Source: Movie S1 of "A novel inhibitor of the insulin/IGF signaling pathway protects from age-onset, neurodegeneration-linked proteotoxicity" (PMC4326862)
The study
The authors treat human cells and the nematode Caenorhabditis elegans with NT219 and test what it does to insulin/IGF signalling, stress resistance, lifespan and the toxicity of aggregation-prone proteins (Aβ and polyglutamine, polyQ).

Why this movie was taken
It belongs to a motility test in which crawling speed is measured in young (day 1) and old (day 11) adults. Companion movies show day 11 worms expressing a 35-repeat polyQ stretch fused to YFP in body wall muscle, given vehicle, NT219 or daf-2 RNAi. This file is captioned as the additional control: untreated day 11 worms expressing YFP alone in their muscles, with no polyQ stretch (polyQ0-YFP). Single panel, several whole worms, dark on a bright background; YFP fluorescence is not visible. The black block at the right edge is not explained. Frame interval and scale are not given, and no label in the frames confirms the strain; the identification rests on the file's caption.

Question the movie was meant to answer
How do old worms that carry no polyQ stretch crawl, as a reference for the polyQ35-YFP groups?

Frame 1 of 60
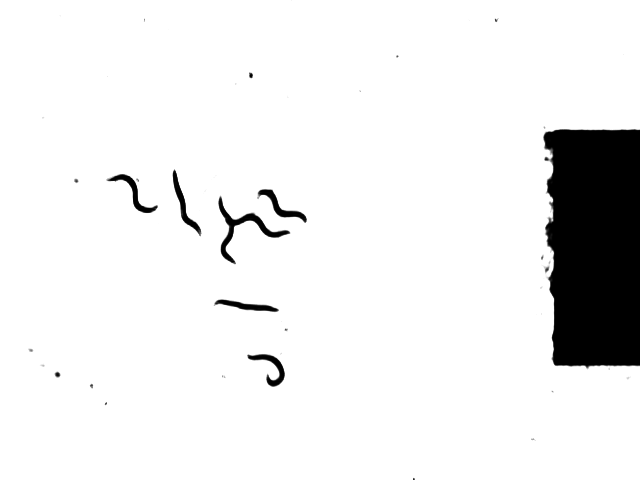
Crawling in *C. elegans* depends on body wall muscle cells arranged in four strips along the body. Cholinergic motor neurons contract one side while GABAergic neurons relax the other, and the pressurised body and elastic cuticle turn that alternation into a travelling bend that pushes against the surface. In other work, crawling declines with age as motor neuron output weakens and then muscle sarcomeres deteriorate; reduced insulin/IGF signalling through DAF-2, which frees the transcription factor DAF-16, slows such decline. In muscle, polyQ35 aggregates increasingly with age and impairs movement. By caption, these day 11 worms make YFP without polyQ, so their crawling should show what age, plus YFP expression, leaves intact.

About seven adults lie in a loose group, two apparently touching to form a Y. Several hold the S-shaped, alternating bends of a crawling worm, so their muscles can still take up, or at least hold, opposed dorsal and ventral contraction. Two are nearly straight, and one is hooked tightly at one end, as in a deep turn, a reorientation or a held posture. The straight worms could be pausing, weakly active or paralysed; a single frame shows posture, not propulsion, so speed and wave travel remain untested.

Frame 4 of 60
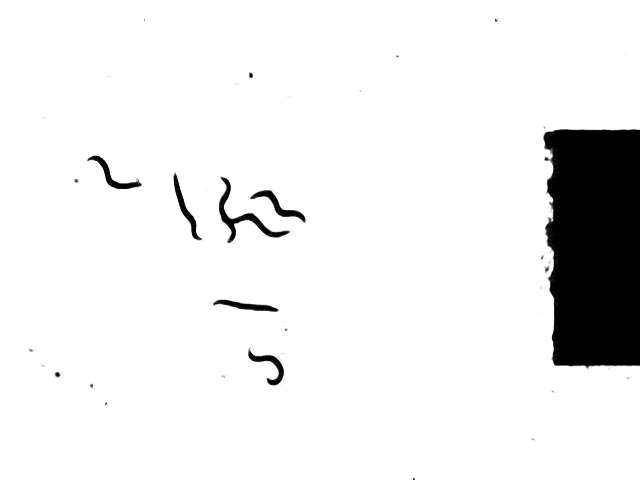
At least two of these worms still drive a full propulsive wave, while others move mainly one end. The outermost worm, farthest from the touching pair, slides about half a body length along its own track as its bends pass back from the leading end, so its motor neurons and body wall muscles still alternate contraction along the trunk. The upright member of the touching pair also travels, sliding past its neighbour's end while that neighbour's trunk barely shifts.

In the worm beside that pair, and in the hooked one, one end swings or rebends while most of the trunk holds its curve. That end is probably the head, whose muscles are driven by nerve ring circuits partly separate from the ventral cord neurons of the trunk. These worms could be pausing and foraging, or have weaker trunk drive with age. One nearly straight worm rebends an end and creeps slightly, so it is not paralysed; the other shows only slight tip movement.

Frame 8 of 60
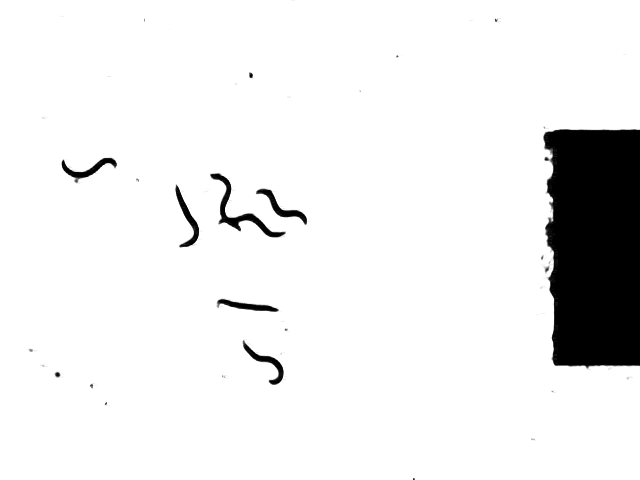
Muscle drive now separates into three levels within this one age group. The outermost worm still crawls fully: after a brief near-pause, in which only its trailing tip curls, it slides a little more than half a body length, threading through bends that stay nearly fixed on the surface, so its trunk waves grip with little slip. The upright worm of the touching pair also draws its rear end forward, leaving its neighbour's end crossing it.

The straight worm nearest the outermost one, its inner neighbour, is intermediate and starts slowly. Its lower end reverses from one bend to the opposite, that curve spreads into the adjacent trunk, and the far end is drawn along behind by about a sixth of a length. The swinging end is therefore probably the head, and the trunk drive that follows it reaches the rear.

In the worm beside the pair, the hooked worm and the other straight worm, one end swings or flexes over a nearly fixed trunk. Repeated movement of one probable head with little propulsion argues against paralysis; a voluntary pause and weak trunk drive would look the same here.

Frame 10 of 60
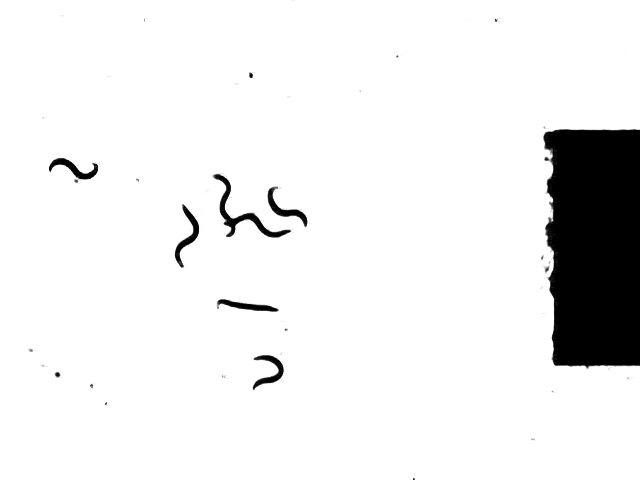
The intermediate worm now shows full propulsion, so trunk drive in this group can come in bursts. The inner neighbour, between the outermost animal and the pair, extends its lower end and rebends it to the opposite side. The rest of its body then follows by about a third of a length through a bend that stays fixed on the surface, so motor neurons and muscle alternate along the whole trunk. The outermost worm advances by about a quarter while its leading end forms a new bend.

The hooked worm first curls its upper end with little progress, then quickly draws that end in as the lower end pushes out, so its body slides around the hook by about a third of a length. Its trunk can therefore propel it, probably after a pause or a change of direction; without knowing which end is the head, I cannot tell forward crawling from reversal.

The worm beside the pair reverses only its upper end over a fixed trunk, and the pair makes only small shifts. The straight worm does not move its trunk, so pausing and weak drive remain unresolved there.

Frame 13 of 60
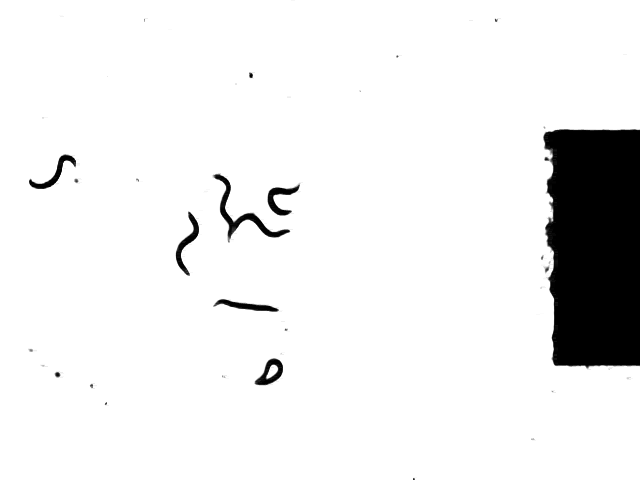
Two worms that had seemed to move mainly one end now reorient with their whole bodies, so their trunk drive was intermittent rather than lost. The hooked worm slides slightly toward its lower end, curls its upper end into a closed coil, then runs that end along the inside until it meets the other. This resembles a reversal followed by an omega turn, making the upper end probably the head. In other work, such turns start with a steep ventral head bend and the head then slides along the body (PMC3614513); the ventral side cannot be identified here.

The worm beside the pair pushes its upper end around a deep bend and draws its rear in behind by about a third of a length, so the end that had been swinging over a still trunk now leads it. The outermost worm pauses, moving only its trailing tip, then advances by about half a length through a crest fixed on the surface, so even strong crawling comes in bouts. Its inner neighbour creeps forward.

The pair barely travels. The straight worm unbends one tip over a still trunk, so some muscle control persists there, but pausing and weak trunk drive remain indistinguishable.

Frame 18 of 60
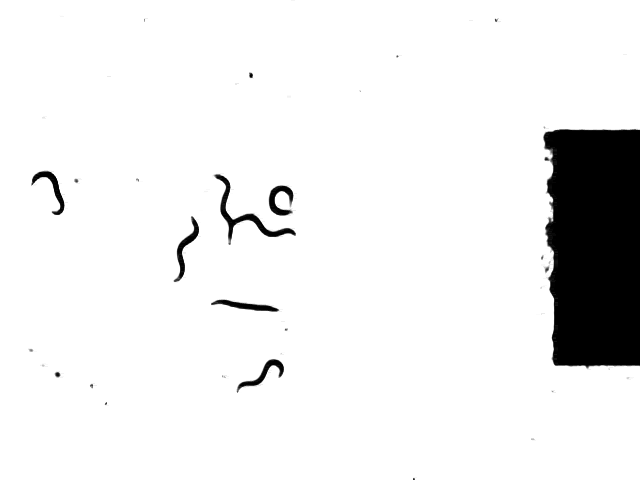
Reversible crawling and deep turning are both intact in the most active of these old worms. The coiled worm holds its loop, then opens it quickly. The limb made by its former upper end stays in place and carries on outward beyond the crossing point, while the other end is withdrawn around the loop. The end that led into the coil therefore also leads out of it, which fits a completed omega turn with that end as the head.

The outermost worm advances away from the group, hooks its leading end, then backs out of that hook as its opposite end leads along a new curve by nearly half a length. It has probably switched command circuits: in other work, AVB and PVC interneurons favour forward drive and AVA backward drive through A-type motor neurons (PMC3614513, PMC5780044). The end that now leads has been the paler one and the one that curls during pauses, like the swinging ends of its neighbours, so the long outward run was probably the reversal, though the head is not resolved.

The worm beside the pair extends its upper end, then abruptly closes into a ring, so its trunk muscles can still bend strongly on one side. The inner neighbour creeps along its bends. One pair member slides slightly outward while the upright one stays nearly still. The straight worm again flexes only a tip.

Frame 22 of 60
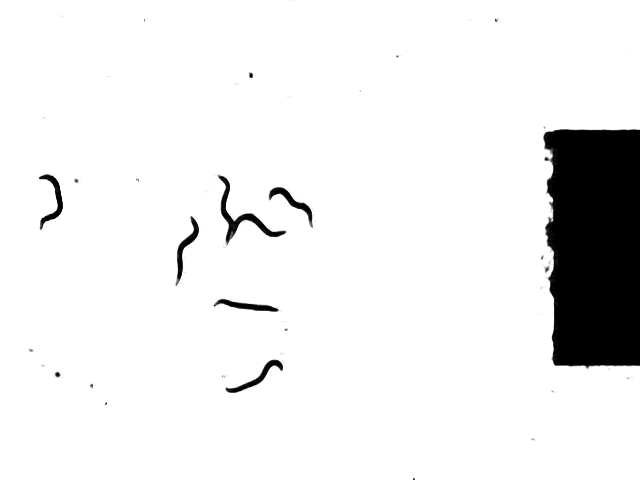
Deep bending gives way quickly to travel in one of these worms, so opposed contraction recovers soon after a strong one-sided bend. The ringed worm beside the pair opens almost at once into an S, and the end that had reached over to close the ring now leads. Its body slides about half a length after that end, most of it as the ring opens, while the hooked rear is drawn up around a crest that stays fixed on the surface. The leading end then bends the opposite way, as at the end of an omega turn followed by forward crawling, though its head is not certain.

The outermost worm moves about a fifth of a length in its new direction, lower end first, then slows while that lower end swings from side to side; this makes it somewhat likelier to be the head. The worm that uncoiled earlier slides only about a tenth of a length as its lower end, probably its head after the turn, rebends. One pair member slides back inward and now overlaps its upright neighbour's lower end. The inner neighbour mainly straightens its lower end.

The straight worm again rebends one tip over a still trunk. Its repeated failure to recruit the trunk makes weak drive somewhat likelier, but a long pause remains possible.

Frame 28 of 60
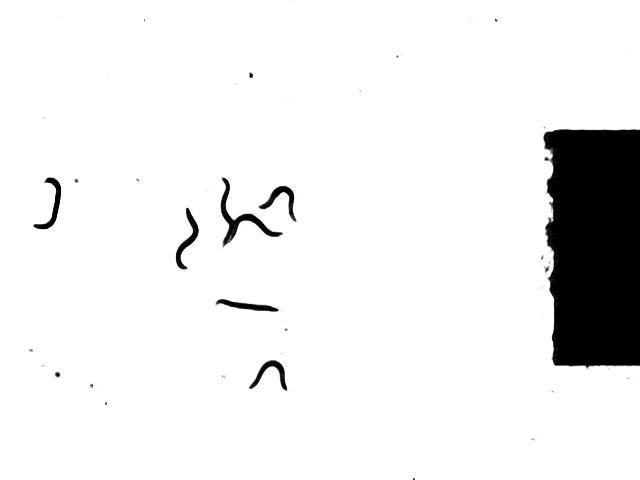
Three of these old worms now switch direction, so a pause does not mark a failed trunk; command circuits probably re-engage the motor neurons in bursts. The worm beside the pair first creeps toward its extended end, then quickly drives its hooked end ahead through a fixed crest, drawing the rest in before slipping back by about a fifth of a length. The inner neighbour extends its lower, probably head, end, then withdraws and curls it while the opposite end leads, as in a short reversal.

The worm that uncoiled earlier swings its lower end over a nearly still trunk, then slides upper end first by about a third of a length. Its lower end is the one that led into and out of the coil, so its swinging supports it as the head and this slide is probably a reversal. The three switches begin within about three frames of one another, so a shared vibration could have triggered them, although the straight worm and the pair give no matching response.

The outermost worm swings its lower end from side to side with little travel, as a pausing worm moves its head. The pair barely shifts, and the straight worm still shows no trunk wave.

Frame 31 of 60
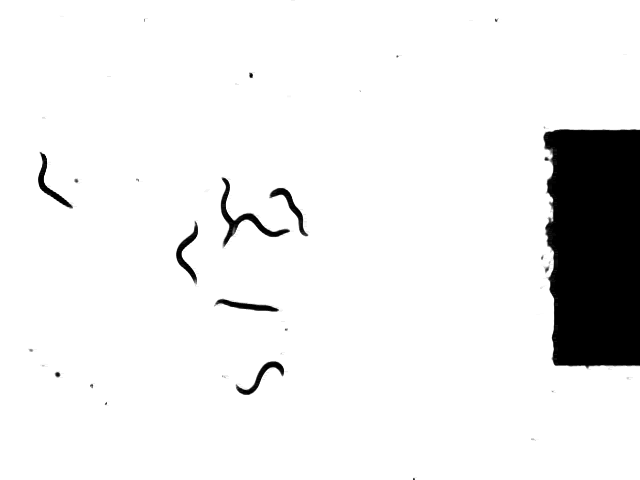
Four of these old worms now crawl at once, each threading its body through a bend that stays nearly fixed on the surface, so the trunk wave still converts muscle contraction into travel with little slip. The outermost worm changes direction: after a short adjustment it quickly slides upper end first by about half a body length, drawing the end it had been swinging through the crest. If that swinging end is the head, this is a reversal, and backward and forward motor circuits probably still exchange control.

The inner neighbour unhooks its lower end, rebends it the opposite way and pulls its rear in by about a quarter length. This fits resumed forward crawling after the brief reversal and supports its lower end as the head. The worm beside the pair advances outward by a similar distance. The worm that uncoiled earlier also goes forward again, probable head first, while that end curls into a new bend, probably a head swing feeding the next wave.

One pair member extends its outer end slightly; the upright one barely moves. The straight worm remains still, so its state is unresolved.

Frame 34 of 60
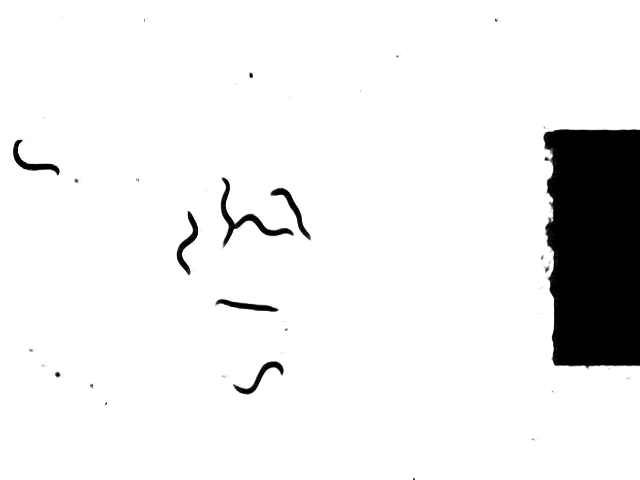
Sustained propulsion and brief direction switching now appear in different worms, so day 11 muscle here can still carry a run of successive waves. The outermost worm keeps going in its new, probably backward, direction: its leading end bends one way, then the other, and hooks again, while the rest is drawn along by about half a body length. Since every bend is followed by travel, rhythmic alternation of dorsal and ventral contraction is probably strong along its whole trunk.

The inner neighbour slides slightly lower end first, then withdraws that end as its upper end pushes out and rebends, passing about a fifth of a length back through its fixed crest. If the lower end is the head, as earlier notes suggest, this is another short reversal. The worm that uncoiled earlier extends its lower, probable head, end, then draws most of it back, with little net travel.

One pair member shifts slightly outward, freeing its inner end from its neighbour's lower end; the worm beside it creeps. The straight worm stays still.

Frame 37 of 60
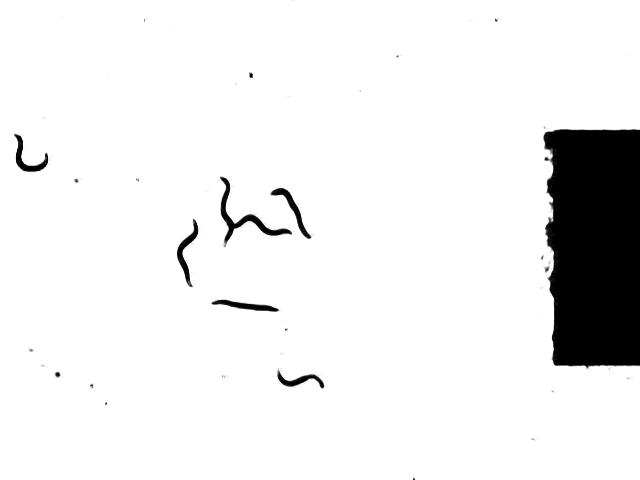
At least one of these old worms can turn muscle contraction into fast, efficient travel, and it probably does so backward. The formerly hooked worm, beyond the straight one, threads nearly its whole length through a single fixed crest, then through the next bend, in three frames. The leading end is the one opposite its probable head, which led it out of the coil, so this looks like a long reversal in which each new bend forms at the tail. A wave that grips this well probably needs alternating drive along the whole trunk, in other work from A-type motor neurons during reversal (PMC5780044), and muscle able to respond to it.

The inner neighbour steadily slides about a seventh of a length lower end first. This fits resumed forward crawling after its brief withdrawal, and again supports that end as the head. The outermost worm rebends both ends, curling one inward, with little net travel; it has probably paused after its run.

The pair and the worm beside it barely move. The straight worm unbends one tip without a trunk wave, so local muscle control persists there, but weak trunk drive and a long pause remain indistinguishable. Speed clearly varies from worm to worm and bout to bout, so a short sample would misjudge this control group.

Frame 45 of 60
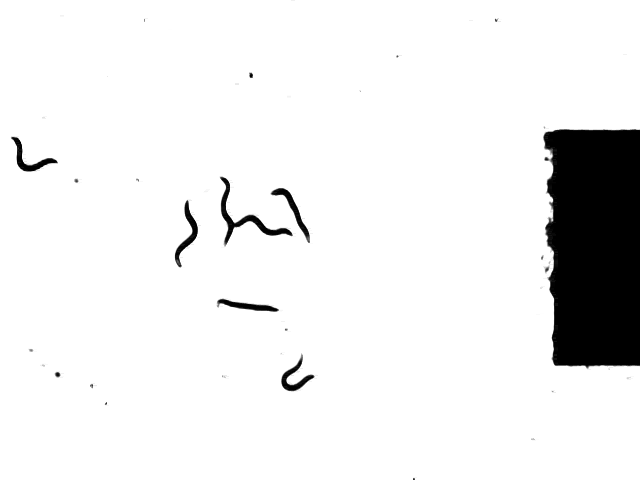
Brief reversals and deep bends still break up crawling in these old worms. The formerly hooked worm, beyond the straight one, first continues its slide tail end first, drawing its probable head back through a bend. It then swings the head end down, out and up, and threads it into a deep hook while the tail is pulled in behind. This completes a long reversal followed by a turn into forward crawling. In other work, sharp turns are commoner after long reversals (PMC3614513), and the sequence again supports the head traced through the earlier coil.

The inner neighbour quickly slides upper end first by about a third of a length through bends fixed on the surface. It then rebends its lower, probable head, end and creeps back, as in another short reversal with slower forward recovery.

The outermost worm unbends its curled end and swings it to the other side and back with little net travel. This repeated swinging over a resting trunk looks like head movement during a pause. The pair stays nearly still, and the worm beside it moves only its lower tip. The straight worm curls one tip over a motionless trunk; this probably reflects working head muscle, but a pause is still not excluded.

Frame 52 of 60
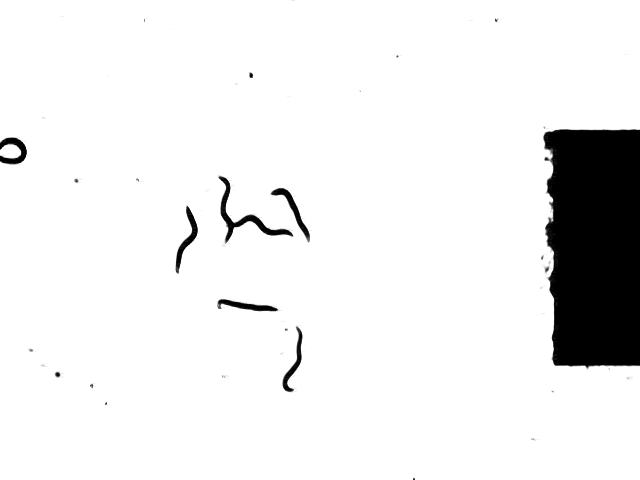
Deep body bending and whole-trunk propulsion remain available to two worms that alternate turns with travel, while their neighbours stay slow or still. The outermost worm first moves upper end first, partly leaving the field, as its swinging end curls. That curled end then leads back beneath the body through a nearly fixed bend until the visible part of the worm forms most of a ring. This resembles a short reversal followed by an omega turn, so the swinging end is probably the head; the field edge hides part of the sequence. If so, the worm's earlier long outward runs, led by the other end, were probably made backward.

The formerly hooked worm, beyond the straight one, leaves its deep hook: its probable head extends while the tail is drawn around the crest, advancing about two fifths of a body length. This fits forward recovery after its turn and shows the strong bend can relax into an alternating wave.

The inner neighbour creeps about a tenth of a length lower end first. The pair, the worm beside it and the straight worm hardly move.

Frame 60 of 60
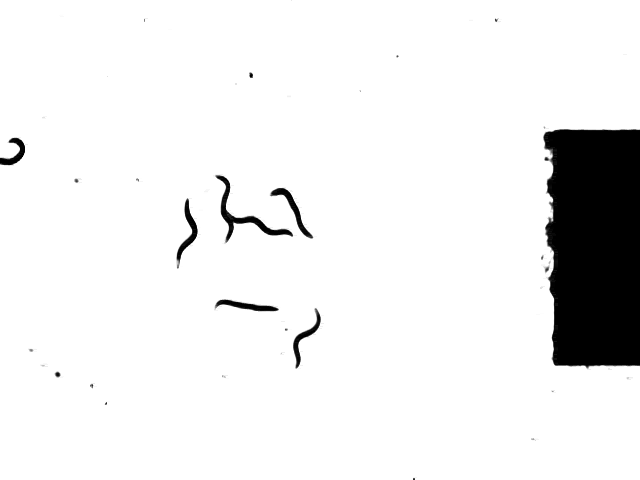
Coordinated propulsion persists to the end in two worms, while the rest show mostly local control. The formerly hooked worm, beyond the straight one, quickly swings its probable head to the opposite side and releases its rear hook. After slowing, it advances again and rebends the leading tip, travelling nearly half a body length in all. Its head bend probably feeds the next trunk wave, continuing forward recovery from its turn.

The outermost worm's ring opens as its leading limb runs out of the field and its trailing end is drawn around the bend, supporting a turn led by the curled, probable head end.

The inner neighbour creeps upper end first by about a tenth, probably a brief reversal. The pair's sideways member draws its inner end off its upright neighbour, briefly breaking contact, then crosses it again while its outer tip flexes and a trunk bend flattens, so it too can still shift its trunk a little. The straight worm unbends one tip without crawling.

Without polyQ, several day 11 worms thus keep waves, turns and direction switching, but in uneven bouts. This movie alone cannot separate age from YFP effects, or show how polyQ35 or NT219 alters speed.

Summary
Crawling depends on motor neurons that alternate contraction of dorsal and ventral body wall muscle, while the pressurised body and cuticle turn each bend into a push against the surface. At frame 1, about seven old adults lie in a group, most of them already bent. By frame 10 the outermost worm has slid more than a body length along its track, and its inner neighbour and the upright pair member have shifted. Around frames 11–22 the hooked worm coils and comes out led by the same end, as in an omega turn, and the worm beside the pair closes into a ring, opens it and slides about half a length. Between frames 26 and 28 three worms switch direction almost together. The outermost worm then runs (frames 29–34), and the formerly hooked worm covers about a body length in three frames (34–37), in both cases probably tail first. From frame 38 to 60 these two turn and travel, the outermost partly leaving the field. The inner neighbour mostly shuttles back and forth, the pair stays crossed apart from a brief break at frame 54, and the straight worm flexes only one tip. Command circuits probably drive the intermittent bouts; neural activity was not seen.

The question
The movie answers this partly. Old worms carrying no polyQ stretch, by caption, can still crawl with coordinated waves, deep turns and direction changes, but they do so unevenly. The outermost worm travels furthest, about one and a half body lengths net before it reaches the field edge, and the formerly hooked worm ends just over half a length from its start. The inner neighbour moves with little net gain, the worm beside the pair is active until about frame 31 and then nearly still, the pair is mostly slow after the first frames, and the straight worm never crawls (frames 1–60). So polyQ is not needed for poor movement at this age. In the companion movie captioned polyQ35 with vehicle, five of seven worms stay in place as the straight worm does here, whereas most worms in the NT219 and daf-2 RNAi movies travel. That fits a polyQ35 effect beyond age, but about seven worms per movie give only a rough reference, and true speed needs a scale and frame interval.

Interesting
1. The straight worm keeps flexing one tip, probably its head, over an immobile trunk. In other work, motor neuron transmitter release declines first, and muscle deficits appear only between about day 11 and day 15 (PMC3895751), so failing trunk drive is plausible. Moderately sure; a long pause or injury is possible. Prod the worm, then stimulate trunk muscle optogenetically: a strong contraction would point to failing neural drive, a weak one to failing muscle.

2. The fastest runs, by the outermost and formerly hooked worms, are probably reversals, and the inner neighbour's switches cancel its travel. Speed scored without direction could therefore reflect command-circuit behaviour as much as muscle. Moderately sure, because heads are only inferred from swinging, paler tips and turn sequences. Track head-marked worms, score forward and backward speed separately, and compare them after silencing AVA.

3. Mobile and nearly immobile worms coexist at one stated age, but several change rank: the hooked worm starts still and becomes active, while the worm beside the pair does the reverse. Only the straight worm stays consistently immobile. Individuals may age at different rates; in other work, maximum speed at day 9 predicts an individual's remaining life (PMC4656132). Local food, handling or dwelling could also explain it. Unsure. Follow single worms from day 1, retest them on fresh plates, and compare later motility with sarcomere integrity and lifespan.

